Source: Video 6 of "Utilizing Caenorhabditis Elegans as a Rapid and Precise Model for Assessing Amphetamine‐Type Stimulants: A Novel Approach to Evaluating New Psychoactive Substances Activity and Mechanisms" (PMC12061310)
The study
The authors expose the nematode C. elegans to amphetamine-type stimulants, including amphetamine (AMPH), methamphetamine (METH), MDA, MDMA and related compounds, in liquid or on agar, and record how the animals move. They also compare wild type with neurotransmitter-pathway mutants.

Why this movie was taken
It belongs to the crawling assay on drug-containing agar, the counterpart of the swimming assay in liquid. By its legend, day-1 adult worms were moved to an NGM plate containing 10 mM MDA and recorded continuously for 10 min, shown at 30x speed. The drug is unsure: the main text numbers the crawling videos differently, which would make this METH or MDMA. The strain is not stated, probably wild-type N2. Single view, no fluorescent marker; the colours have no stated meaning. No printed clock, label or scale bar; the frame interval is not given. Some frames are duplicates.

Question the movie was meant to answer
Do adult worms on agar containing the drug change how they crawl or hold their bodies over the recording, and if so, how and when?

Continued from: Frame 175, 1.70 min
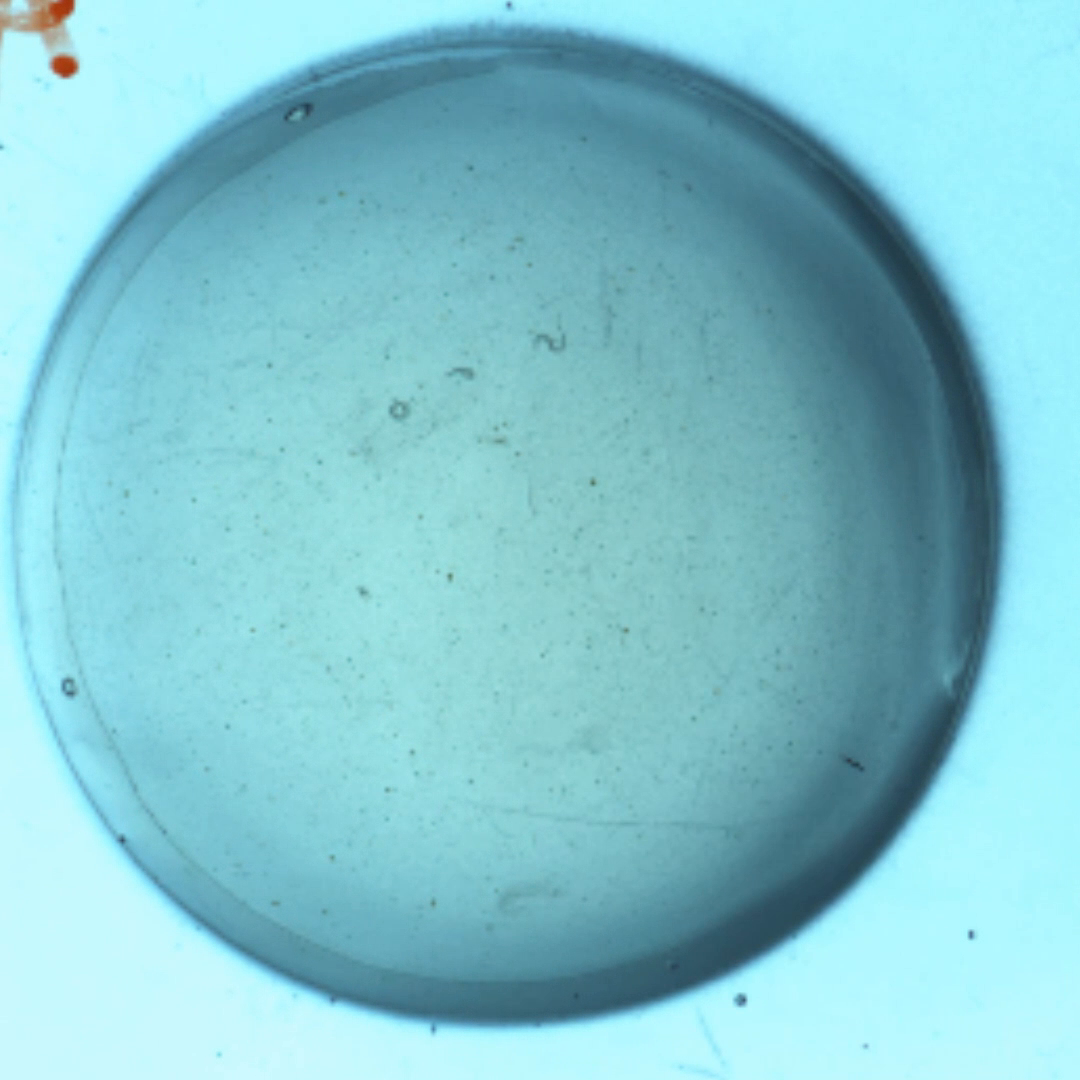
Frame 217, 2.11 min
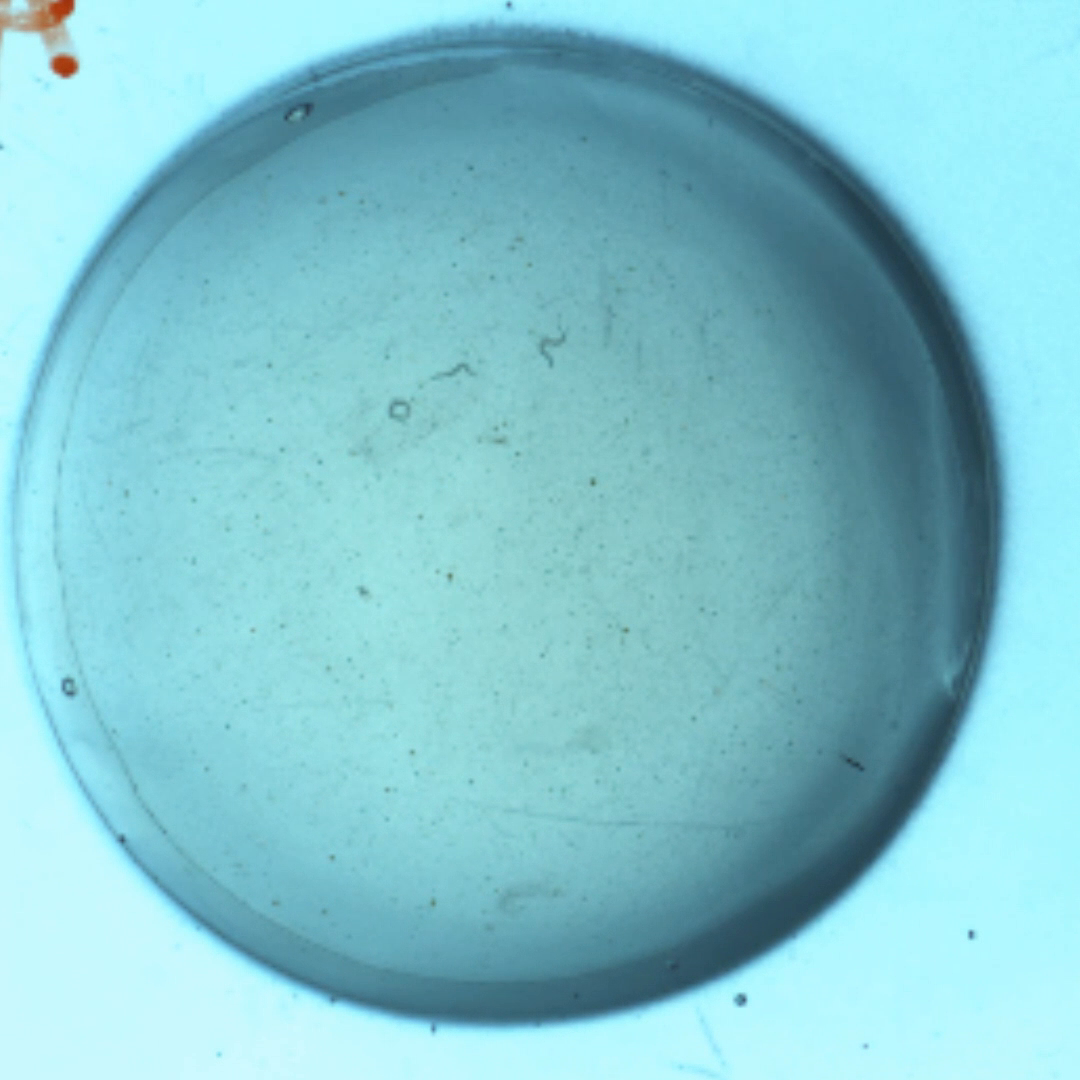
The first worm breaks out of its long-held hook, so its muscle was not locked in contraction. Between 1.70 and 1.76 min it becomes almost straight, and it stays so to about 1.83 min. One end then bends from 1.90 min, and by 2.11 min the body carries deep opposing bends. Both sides of its body wall can therefore relax and shorten in turn, yet it stays at its landing spot. Whether these bends travel along the body is not yet clear, but they weaken my reading of its earlier deepening as a building one-sided drug effect.

The third worm arches more deeply by 1.83 min, then opens into a shallow S by 2.11 min, also with little progress, as might follow handling or early drug action.

The second worm remains a ring in every view, now about 45 s in all, far longer than a typical omega turn. The ring is not frozen: from about 1.90 min the space inside it widens steadily, so the one-sided contraction is probably easing or being reshaped while the loop stays closed. Slow circling inside the ring cannot be excluded. The animals thus differ in posture but share poor net movement.

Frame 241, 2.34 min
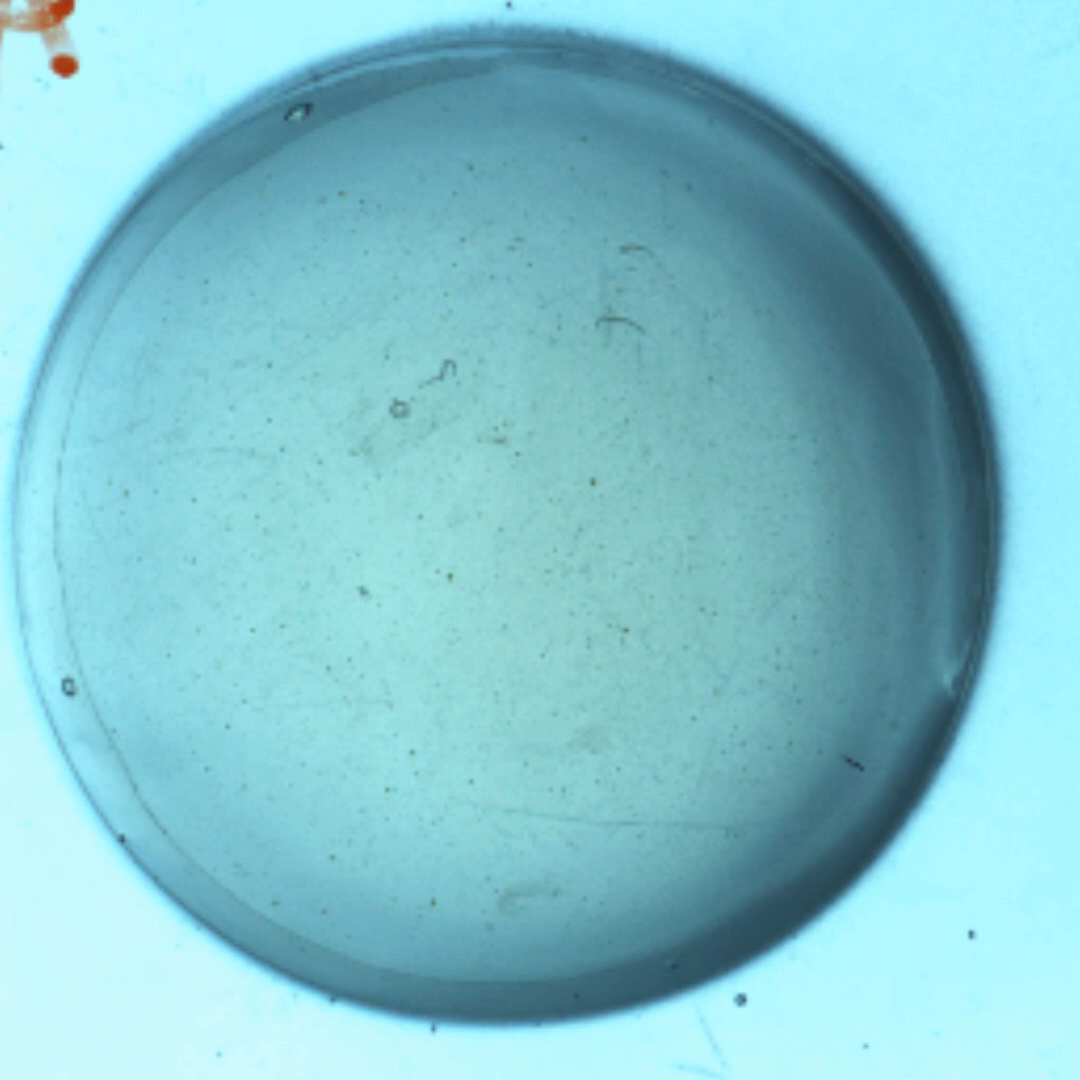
The first worm now leaves its landing spot and crawls, about two minutes after arrival, so its poor progress so far was reversible. Its deep opposing bends open into a simpler shape by 2.14 min, then it travels more than one body length by 2.34 min, alternating between S-shaped and arched postures at about an eighth of a body length per second. Its motor circuit can again coordinate alternating contraction well enough to push against the surface film, whether forward or in reverse. The pick comes over the plate from 2.12 min, just before the bends open, so vibration sensed by touch neurons may have prompted the departure; recovery from the earlier transfer is the other reading.

The second worm remains a ring, now for almost 60 s, but it is under active control. Its widened loop pulls tight again between 2.22 and 2.28 min, soon after the pick's visit, so muscle on the inner side can still shorten further. Its coil does not reflect a uniform paralysis of the group. The third worm deepens the bend at one end with little progress. A new arched body, a fourth adult, lies on previously bare agar by 2.20 min and hardly moves, as might follow handling.

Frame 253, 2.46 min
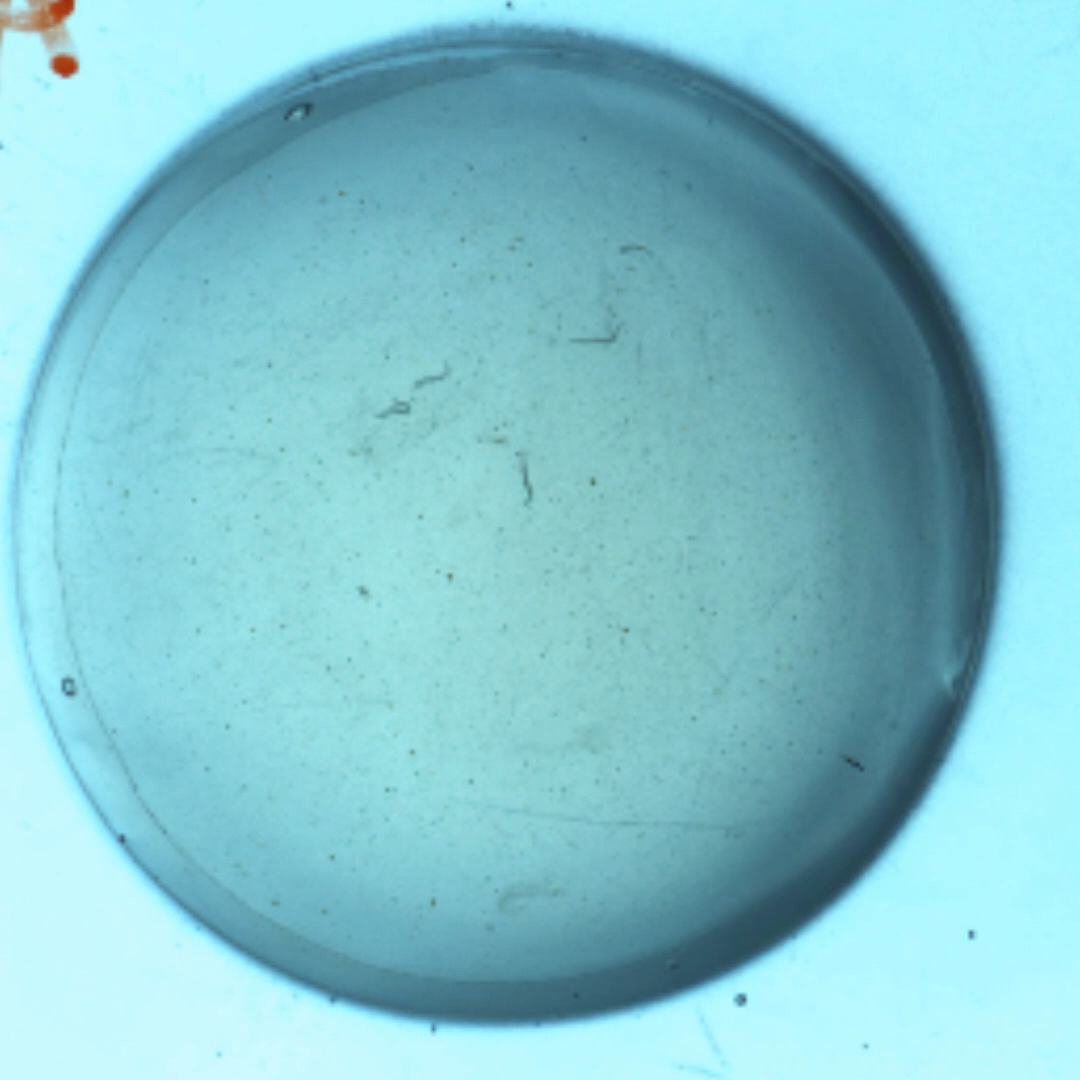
The second worm starts to break its coil after about a minute, so its muscle was being held contracted by reversible drive rather than locked. Its loop loosens slightly by 2.40-2.42 min, at 2.44 min one end reaches out of it, and it extends further by 2.46 min. Muscle on the inner side must be relaxing within a second or two. The third worm, its neighbour, opens its hook into a shallow S at the same moment. Both changes follow the pick, over the plate from 2.36 min, which has placed another adult nearby by 2.42 min, so vibration sensed by touch neurons may have triggered them. In other work, tapping the plate evokes reversals. Coincidence remains possible.

The first worm folds deeply at 2.38 min, then swings round, heads back toward its landing spot and straightens most of its body by 2.46 min. This brief turn shows what the second worm could not complete earlier. The new arrival holds a gentle bend. The fourth adult keeps its arch where it was set down, so it has shown no propulsion since landing.

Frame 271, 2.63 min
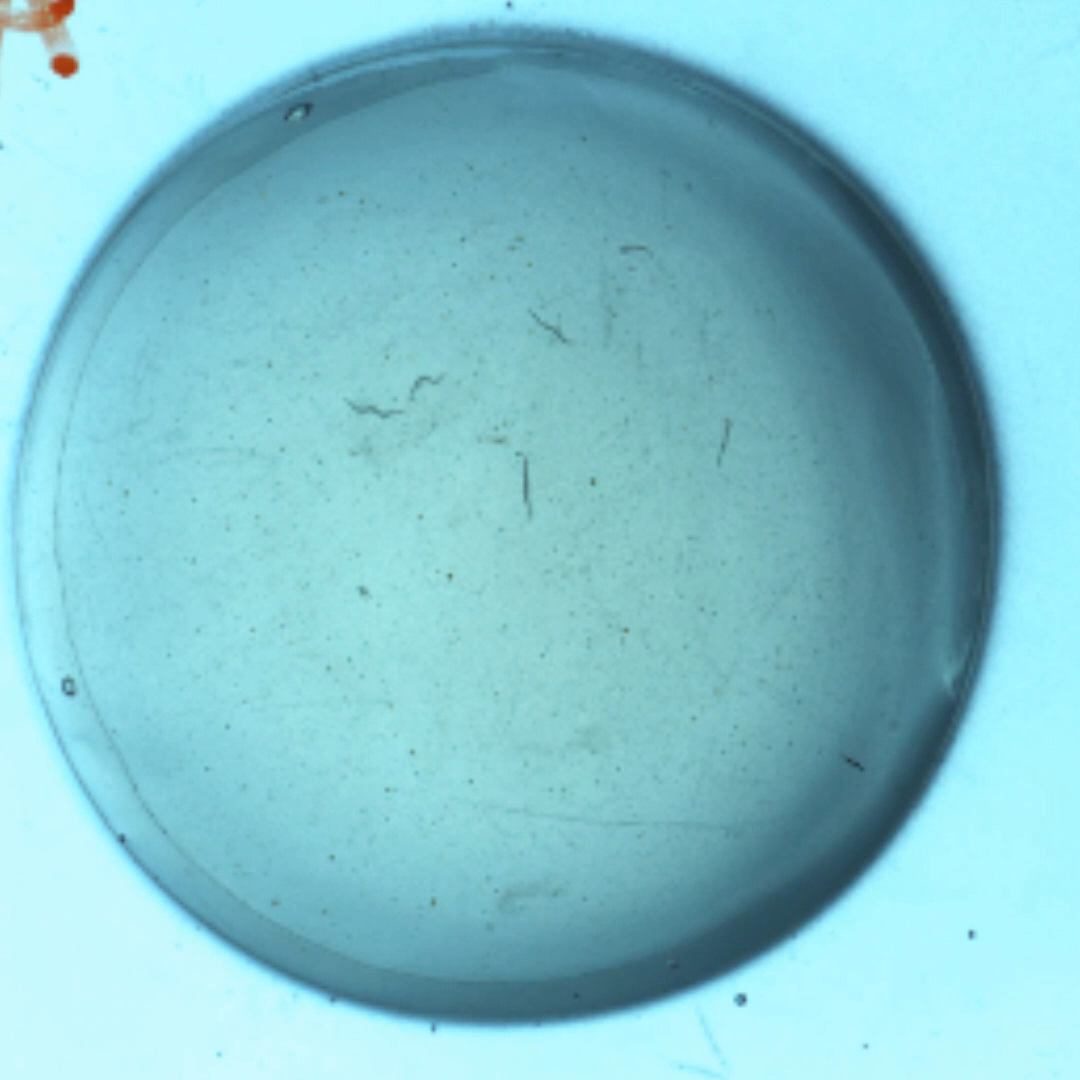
The second worm completes its uncoiling within about five seconds, confirming that its minute-long contraction was reversible. Its remaining loop opens to a hook by 2.49 min and to a chain of shallow opposing bends by 2.54 min, so muscle on both sides is shortening again at different points along the body. It then barely travels, so restored bending has not yet become propulsion. The third worm, next to it, deepens the bend at its far end, also with little progress.

The first worm crawls most of a body length, flattening its hook as it goes, but slows after 2.54 min. The worm placed near 2.42 min loses its bend by 2.51 min and stays almost straight in place. Both sides of its body wall must be equally long, through relaxation or balanced contraction; handling is a likelier cause than seconds of drug. Another adult appears by 2.60 min, folded at one end, and straightens by 2.63 min, so its muscle relaxes readily on arrival.

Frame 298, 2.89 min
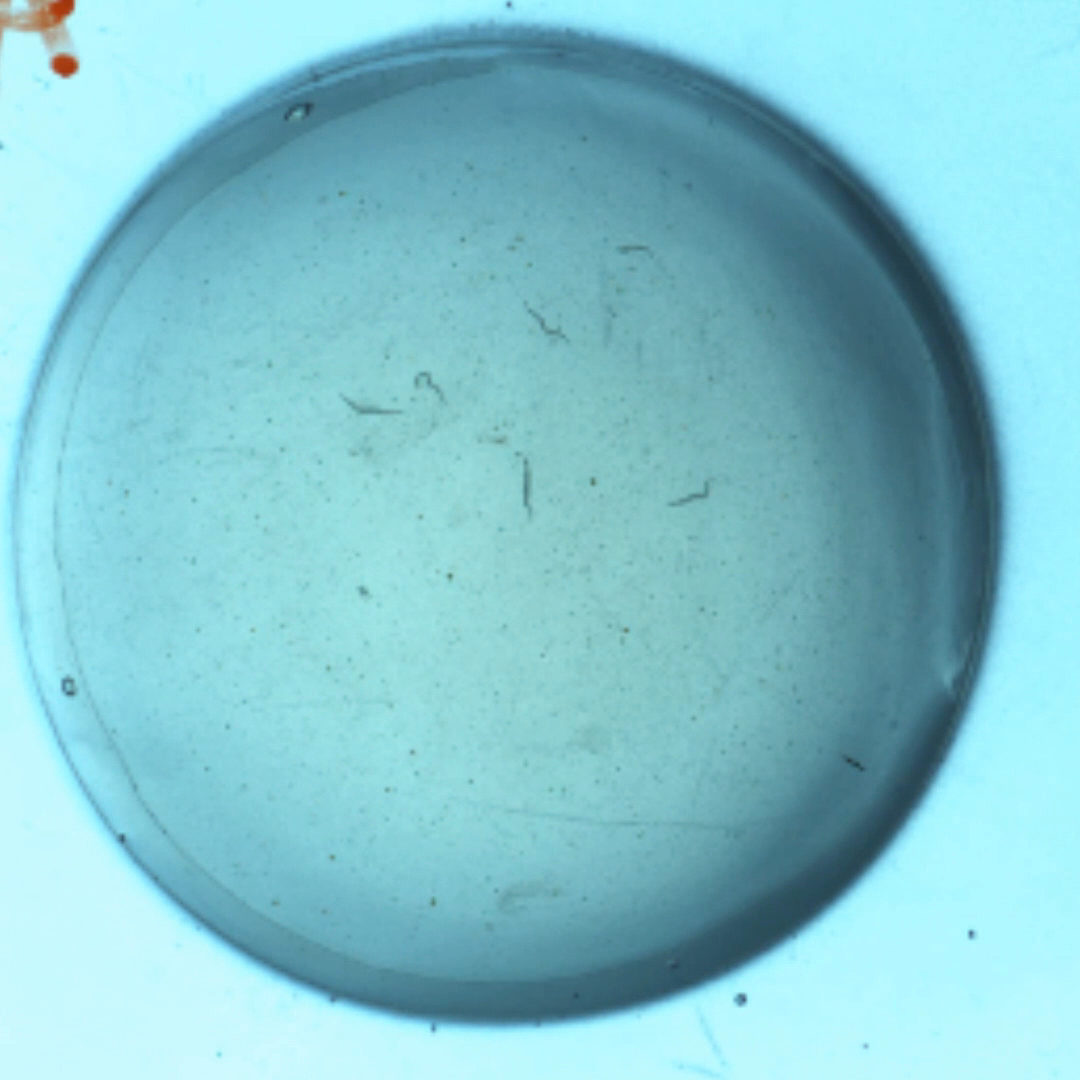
The latest arrival is the animal that crawls now, within about 17 s of landing. It bends one end by 2.72 min, arches by 2.81 min, then swings its line of travel toward the straight worm, moving about one body length by 2.89 min. The bend ends up near its trailing end, so contraction probably passes along the body rather than locking in place; head and tail cannot be told apart, so this may be forward or reverse crawling. The pick is absent, so fresh contact is not needed to drive it, though the worm was handled only seconds before.

The first worm is back near its landing spot. It straightens and creeps only about a sixth of a body length by 2.73 min, then stops advancing and begins to bend again near one end. Its burst of crawling therefore lasted only about half a minute.

The third worm tightens its bend into a deep hook, fastest after 2.81 min, and one end swings over, as in the start of a turn. The second worm loses most of its opposing bends but gains no ground. The straight worm stays straight, about 28 s after landing. Active bending therefore coexists with poor travel, and unequal exposure or handling recovery could explain that as well as the drug.

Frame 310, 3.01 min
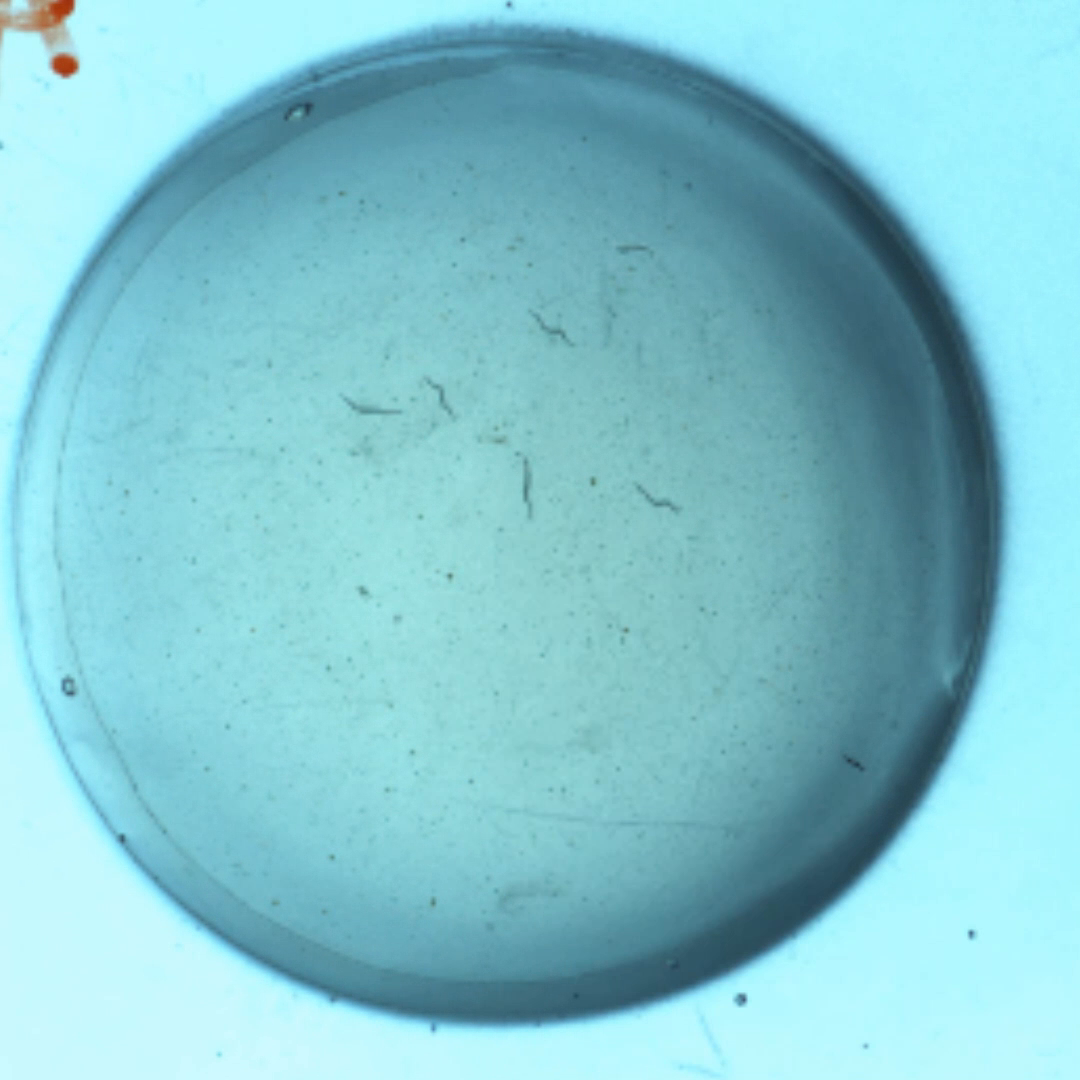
Two of the worms are still coordinating crawling bends, while others hardly travel. The latest arrival moves about half a body length past its turn toward the straight worm, and its sharp bend opens into a shallow S. The third worm opens its deep hook into opposing bends within about six seconds and shifts about a third of a body length away from the hooked end. Muscle on the inner side relaxes as contraction appears elsewhere, so this hook was a brief bend rather than another sustained coil.

The pick and hand are over the plate from 2.90 min, but the third worm's hook was already swinging over before that, so vibration may have helped rather than started it. The tip comes beside the straight worm at 2.95 min, yet that worm hardly responds. Weak touch signalling, low motor drive, or a lack of real contact could explain this. The first worm forms fresh opposing bends near its landing spot but slides back only about a sixth of a body length, so it bends without much propulsion. The second worm stays put. No new worm is evident. The varied responses argue against group-wide paralysis so far.

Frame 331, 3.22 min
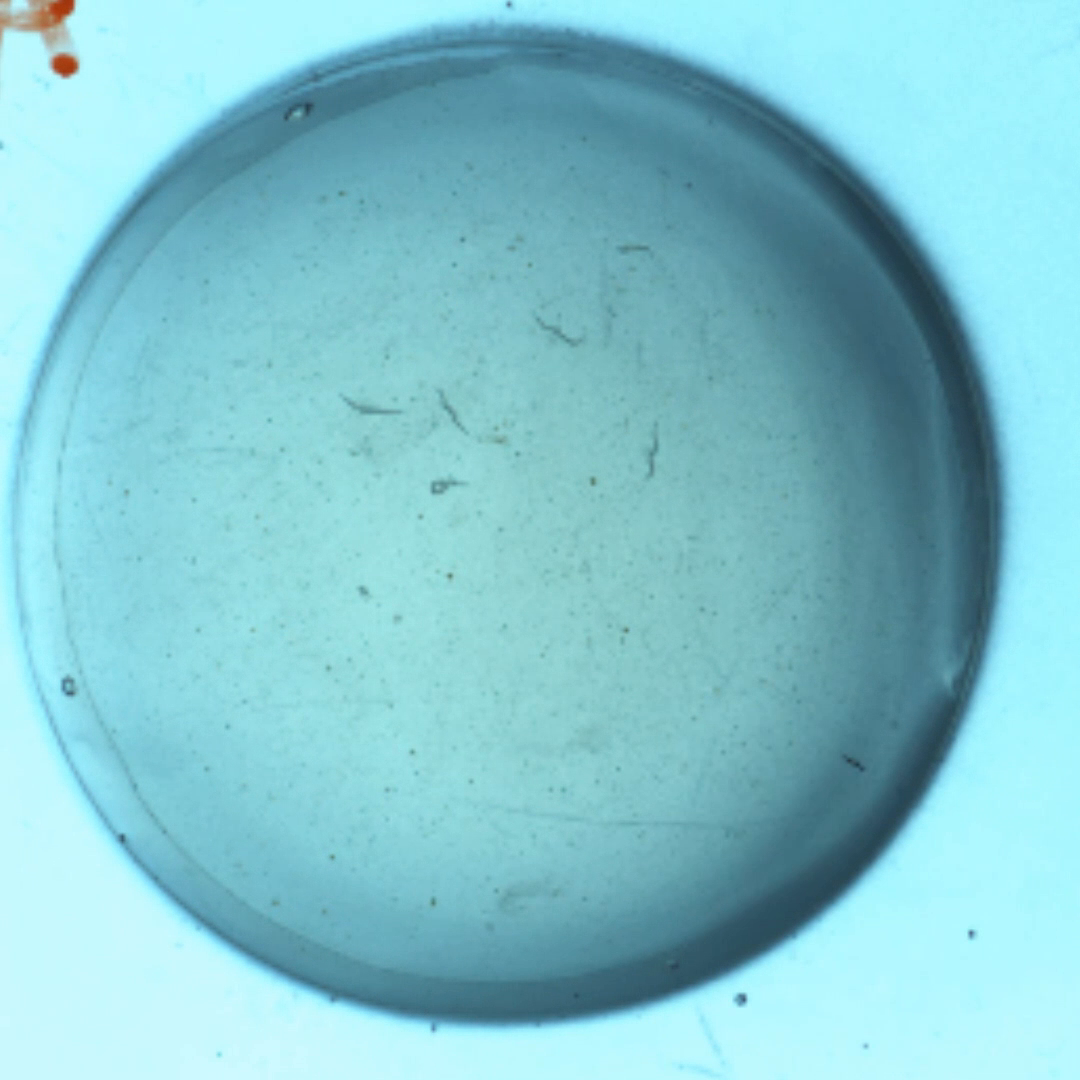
The straight worm was probably lifted by the experimenter and set down as a coil, so this ring likely reflects handling. It stays straight on its spot until 3.18 min, about 45 s after landing, with the pick tip roughly a body length away. By 3.22 min, about two seconds later, its spot is empty and a small closed ring with a short tail lies about one and a half body lengths off, too far for so still a worm to crawl. A swap for a new animal is possible. The ring resembles the coil in the opening still, but cannot date it.

The travelling adult, the latest to land, swings one end sideways and its body follows through the bend, nearly a body length in about 12 s, led by the end that had trailed. It has probably switched between forward and reverse crawling, so its motor circuit remains coordinated; repeated pick visits may contribute.

The third worm flattens its bends while creeping a fraction of a body length. The first worm opens its bends on its landing spot without travelling, and the second stays put.

